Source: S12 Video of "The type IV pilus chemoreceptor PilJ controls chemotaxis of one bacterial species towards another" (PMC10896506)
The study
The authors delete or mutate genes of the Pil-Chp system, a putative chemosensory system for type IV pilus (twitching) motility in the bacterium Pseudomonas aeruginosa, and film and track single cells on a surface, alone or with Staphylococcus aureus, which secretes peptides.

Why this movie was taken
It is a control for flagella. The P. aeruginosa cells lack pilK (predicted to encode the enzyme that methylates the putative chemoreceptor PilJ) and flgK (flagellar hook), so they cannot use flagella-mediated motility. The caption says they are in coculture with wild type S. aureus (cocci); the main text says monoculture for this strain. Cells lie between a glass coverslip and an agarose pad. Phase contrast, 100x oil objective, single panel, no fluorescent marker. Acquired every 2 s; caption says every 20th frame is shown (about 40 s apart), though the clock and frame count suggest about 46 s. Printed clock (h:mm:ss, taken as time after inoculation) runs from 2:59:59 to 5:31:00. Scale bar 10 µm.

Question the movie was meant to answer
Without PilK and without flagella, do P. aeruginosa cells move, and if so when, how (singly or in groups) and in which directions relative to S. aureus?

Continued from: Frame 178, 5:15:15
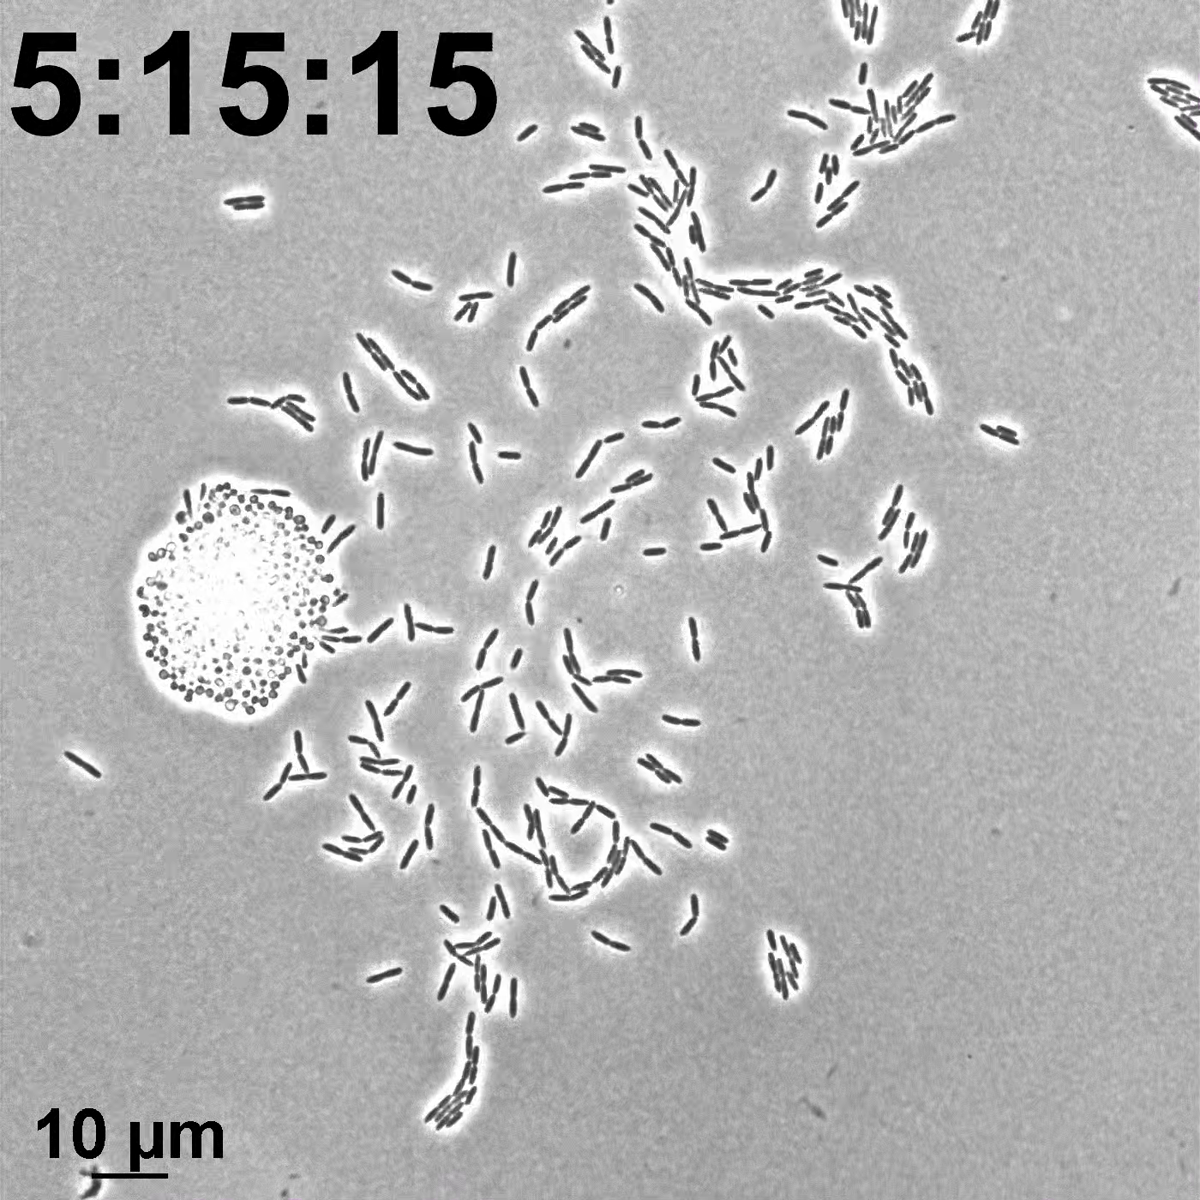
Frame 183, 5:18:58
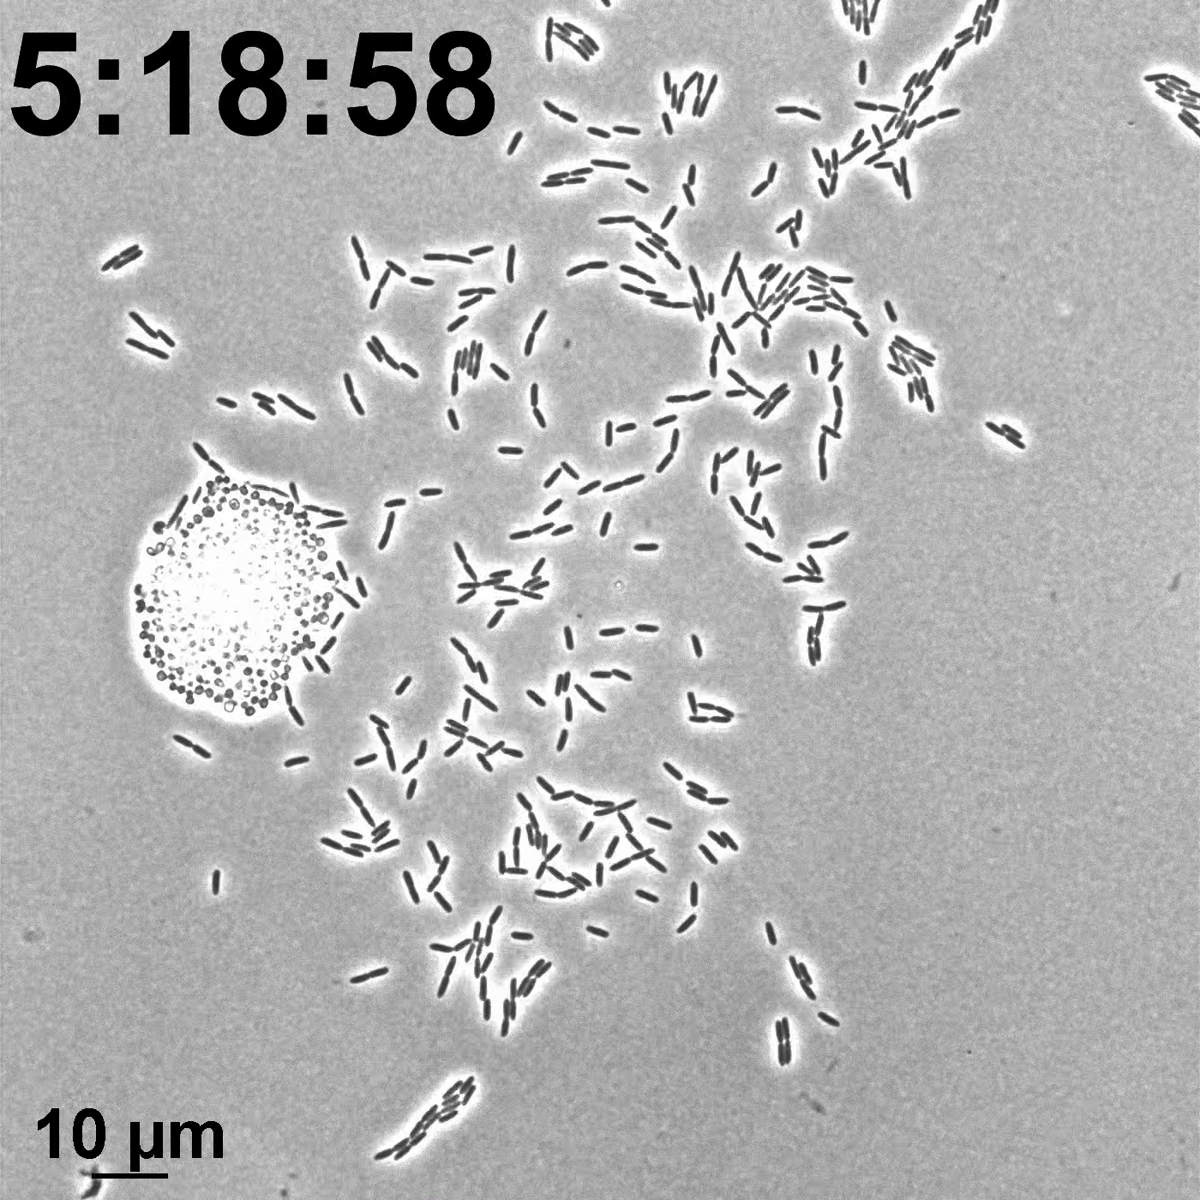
Opposing pulls are breaking up the last dense part of the *P. aeruginosa* colony. Its arch parts from the upper lobe by 5:16:44. Both pieces splay, and a loose mesh of rods bridges the gap again by 5:18:58, while the chain toward *S. aureus* relinks at 5:17:29 and then fragments. Growth cannot reorder cells this fast, so bouts of pilus retraction acting through weak contacts remain the best explanation.

The tail raft breaks free by 5:17:29 and stretches into a staggered file, its front advancing nearly 10 µm away from *S. aureus*.

At the cluster, rods now touch the upper, colony-facing and lower edges, some contacting it by one pole, but entry goes no deeper than the outermost cocci. Meanwhile a pair and a small group nearby travel about 17 µm outward past its upper side, and the single rod noted earlier leaves the field. Proximity therefore does not commit cells to *S. aureus*: attraction may act on some cells, but exploration with transient contacts fits as well.

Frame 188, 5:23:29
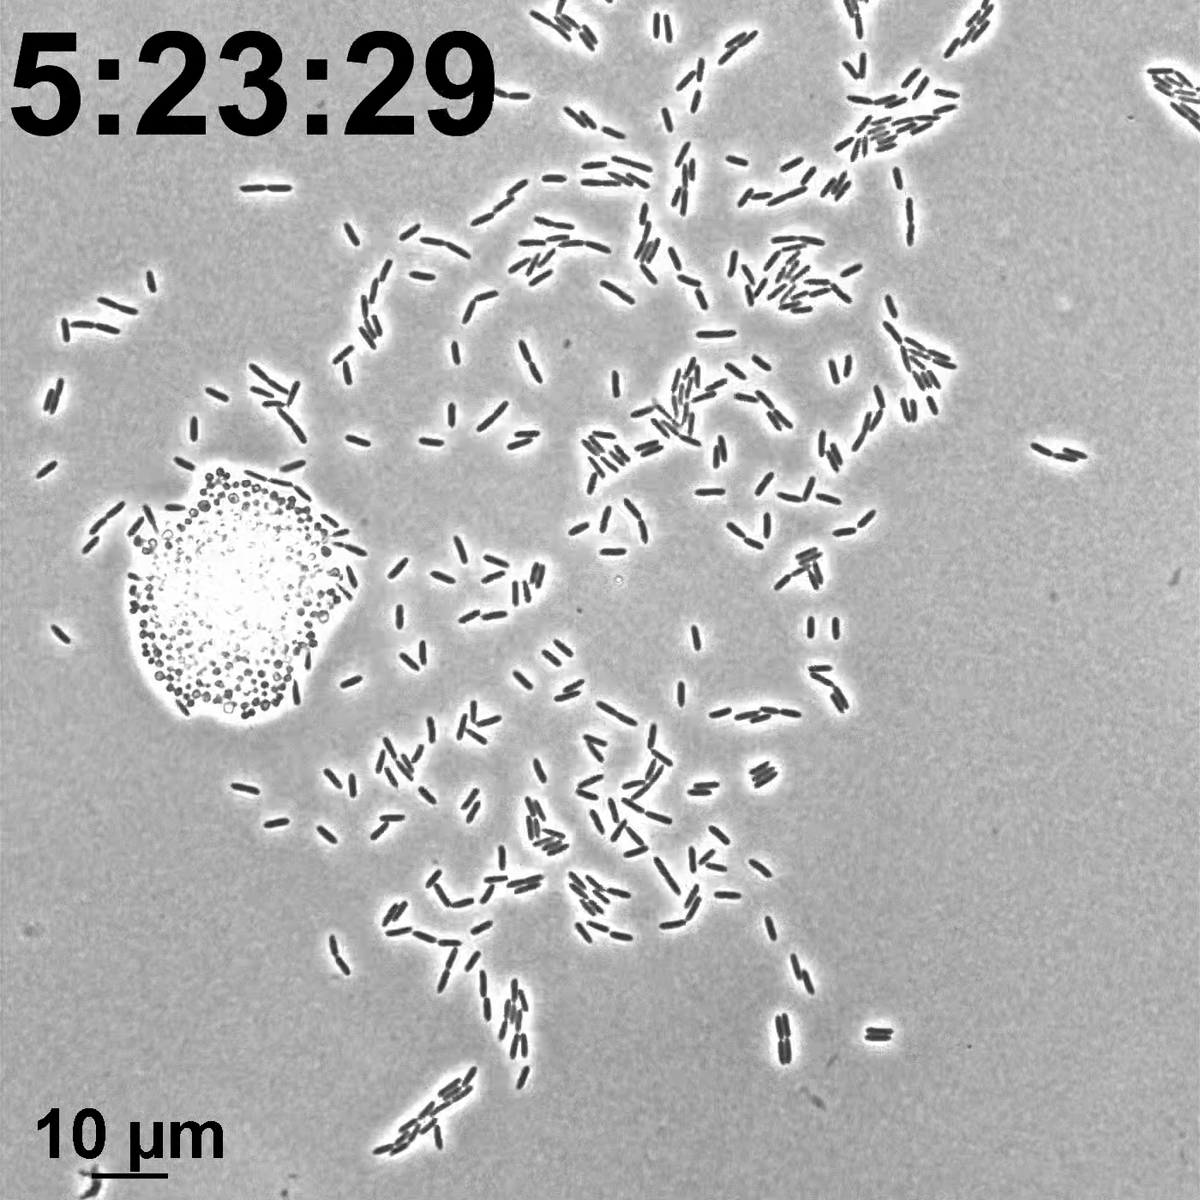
Individual *P. aeruginosa* rods now use the whole perimeter of *S. aureus*, including the side facing away from the colony. By 5:21:59 rods lie along that far edge; one then moves outward about 7 µm in 90 s, while a few others stand just off the upper part of that flank. The small group that had travelled past the cluster gathers into a short file by 5:21:59, then sheds singles that run parallel to the far flank. Cells that pass the cocci can therefore linger nearby, which fits local attraction somewhat better than my last note allowed, though repeated random turns could do the same. A notch opens among the upper cocci where rods sit, suggesting slight displacement, but the core stays intact.

In the former colony, rods gather into a dense raft by 5:21:59, string out as linked files by 5:22:44, then break into clumps and singles. Bursts of pilus retraction through short-lived contacts probably explain this 45-second turnover. The tail raft has parked and is splaying at its rear, so bouts remain local, not colony-wide.

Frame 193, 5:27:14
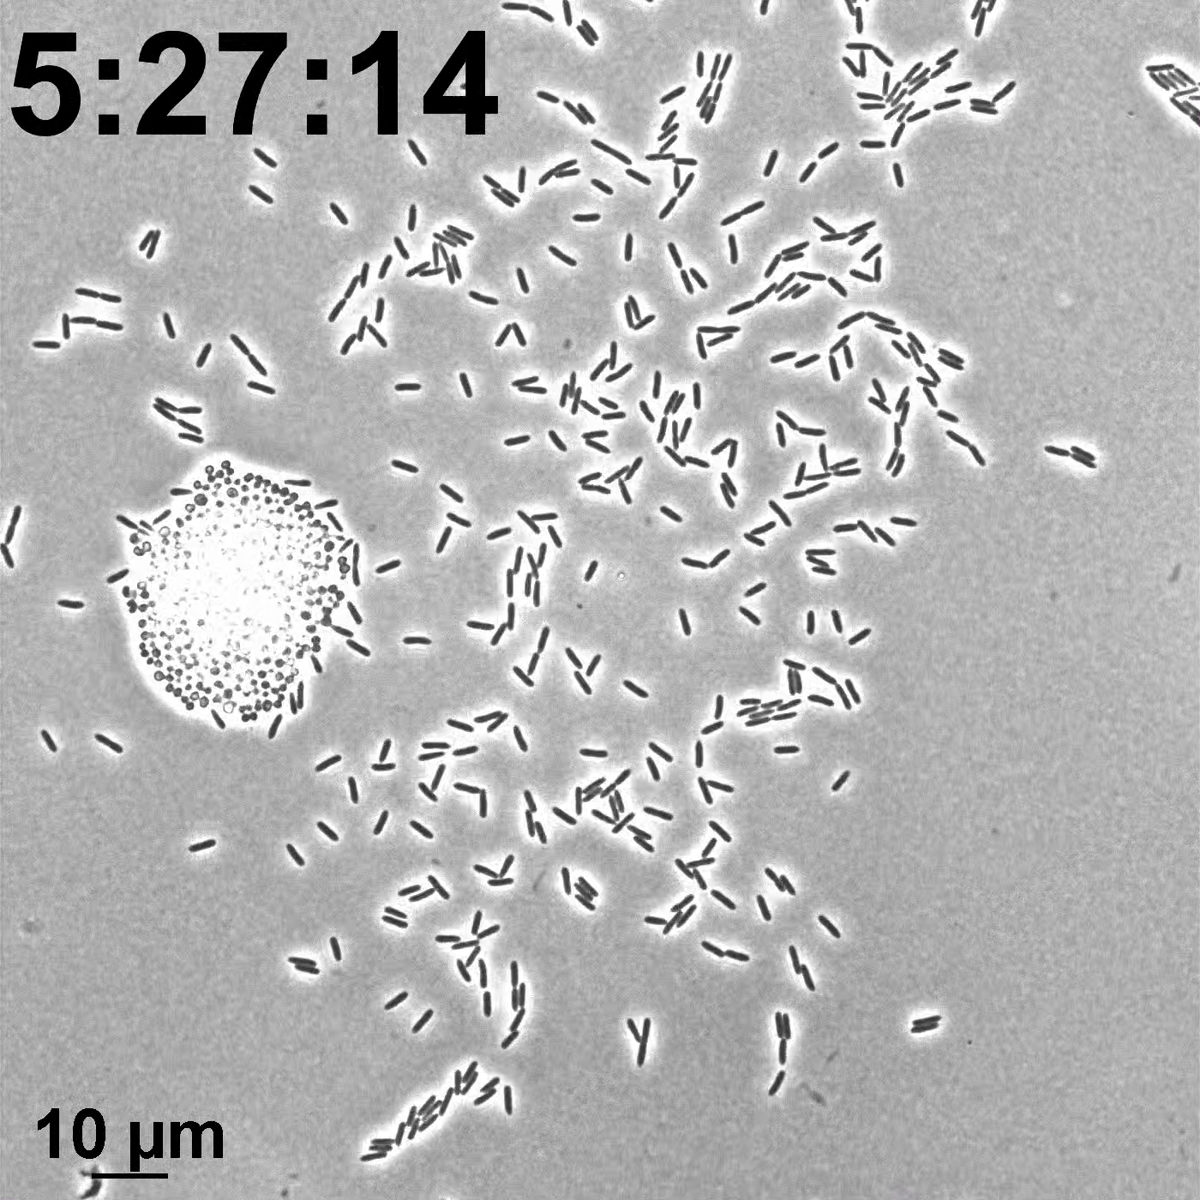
*P. aeruginosa* keeps mixing between groups, and nearness to *S. aureus* still does not set a cell's direction. A raft in the former colony links to its neighbours and sends a file of about four rods toward the cocci by 5:24:59. By 5:25:44 the file has broken into singles spanning much of the gap, and 45 s later that line is gone; some rods probably joined the cluster's edge, but identities are lost between frames. Meanwhile, loose rods facing the cluster draw together into a packed file about 20 µm away, emptying the space they had occupied, before splaying. Pulling on one another probably outweighs any attraction there.

A single rod slips past the cluster's lower side at about 5 µm per minute, and a pair leaves the far flank for the field's edge. Others still touch the cocci, a few pointing inward, but entry deepens no further and the core holds.

The tail raft barely advances, but it is not left alone: a file of rods from the group behind reaches its rear by 5:24:59, stays linked for about a minute and a half, and parts again by 5:27:14 as the raft loosens. Even a parked raft therefore goes on exchanging contacts with its neighbours.

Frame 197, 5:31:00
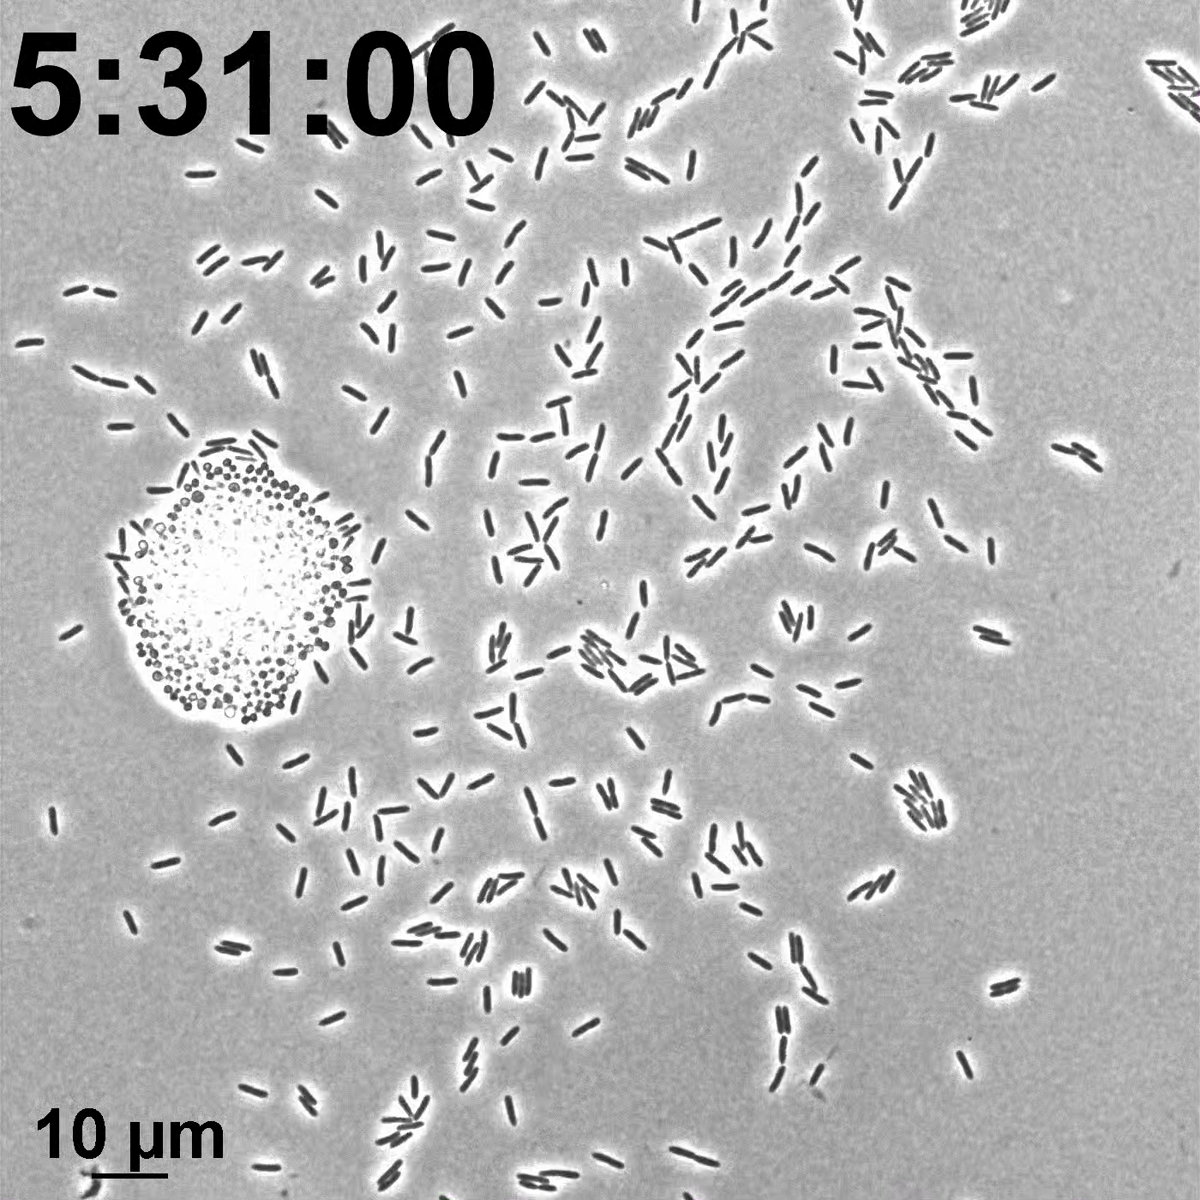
*P. aeruginosa* ends the movie still moving and regrouping, with cells travelling both to and from *S. aureus*. A small group beside the cocci stretches into a file that reaches the upper edge by 5:29:30. By 5:31:00 several rods lie flat along that edge, while the lower edge has largely emptied. Entry goes no deeper than the outermost cocci.

Within the former colony, rods draw into a long chain spanning most of the gap by 5:28:44, break into clumps 45 s later, then link into a new arc, probably through pilus pulls across weak contacts. The tail raft, parked for about ten minutes, comes apart: it splays into clumps by 5:29:30, and by 5:31:00 only a small splayed group and a short file remain. Meanwhile a raft of about ten idles, then runs roughly 12 µm away from the cocci in the last 90 s.

Cells lacking both PilK and FlgK therefore move, probably by pili: first as rafts, later also as singles. Attraction may bias nearby cells, but exploration with transient contacts fits too. Without parental or monoculture cells here, PilK's contribution cannot be judged.

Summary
*P. aeruginosa* lacking PilK and FlgK first grew as a packed raft (2:59:59), doubling in about 40 minutes. Through 3:30:25 it mainly added and rearranged rods, with small outward shifts and one detached pair crossing a notch within the colony (3:13:54). The first raft was free by 3:45:08, a second by 3:55:03 and a third by 4:28:39, moving at about 3–5 µm per minute in bouts. Flagella are ruled out by genotype, and groups moved in opposite directions past nearly stationary neighbours, so pilus retraction is the likely motor, with weak cell contacts holding rafts together.

By 4:50:47 groups were fragmenting. A single rod reached *S. aureus* by 4:53:46 and another by 4:55:17, and by 5:10:48 singles and pairs were widespread, though groups kept reforming. By 5:31:00 rods were scattered across most of the field and lined much of the cocci's edge without deep entry. The *S. aureus* cluster grew from about 12 to roughly 30 µm across, its core intact. Rod area rose roughly twentyfold, so dispersal accompanied growth.

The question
Partly answered. The cells do move without PilK and flagella: mainly as rafts from about 3:45, then also as singles and pairs from about 4:50 (compare 3:30:25, 4:50:47 and 5:10:48). Pili are inferred, because none are visible; in other work, *P. aeruginosa* lacking pilin could not leave its group beside *S. aureus* by this kind of movement (PMC6910820). A companion coculture movie of the same strain shows a colony still packed at 5:00, so this dispersal is not inevitable.

Direction remains unclear. Early rafts passed or left *S. aureus*; later rods approached by several routes, and many touched its edge by 5:31:00, yet others moved past or away. Local attraction is possible, but so are spreading and slowing on contact. The cocci confirm the caption's coculture, so this movie cannot show behaviour in monoculture. Without the parental strain or a PilK-positive *flgK* mutant, it cannot isolate PilK's effect.

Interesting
1. Rafts escape about an hour before lone rods become common. Motility could switch on with crowding, time on the surface or accumulating *S. aureus* secretions. The sequence is clear in this field; its cause is not. Vary starting density, add *S. aureus* supernatant to monocultures, and follow a cAMP reporter.

2. Rafts stall, restart and split, while rods they shed often stay put until others join them. Pilus activity may come in bouts, with net motion depending on whether cells pull together. I am confident of the stop-and-go, moderately of this mechanism. Label pili fluorescently, film at the full 2 s rate, and compare a *pilA* deletion and retraction mutants.

3. Rods collect along the cocci's edge, but entry stays at the outermost layer and some leave. Tight packing may exclude them, or there was too little time. Shallow entry is fairly certain, the reason a guess. Film longer with fluorescent strains and a viability dye, and measure dwell times against inert obstacles.

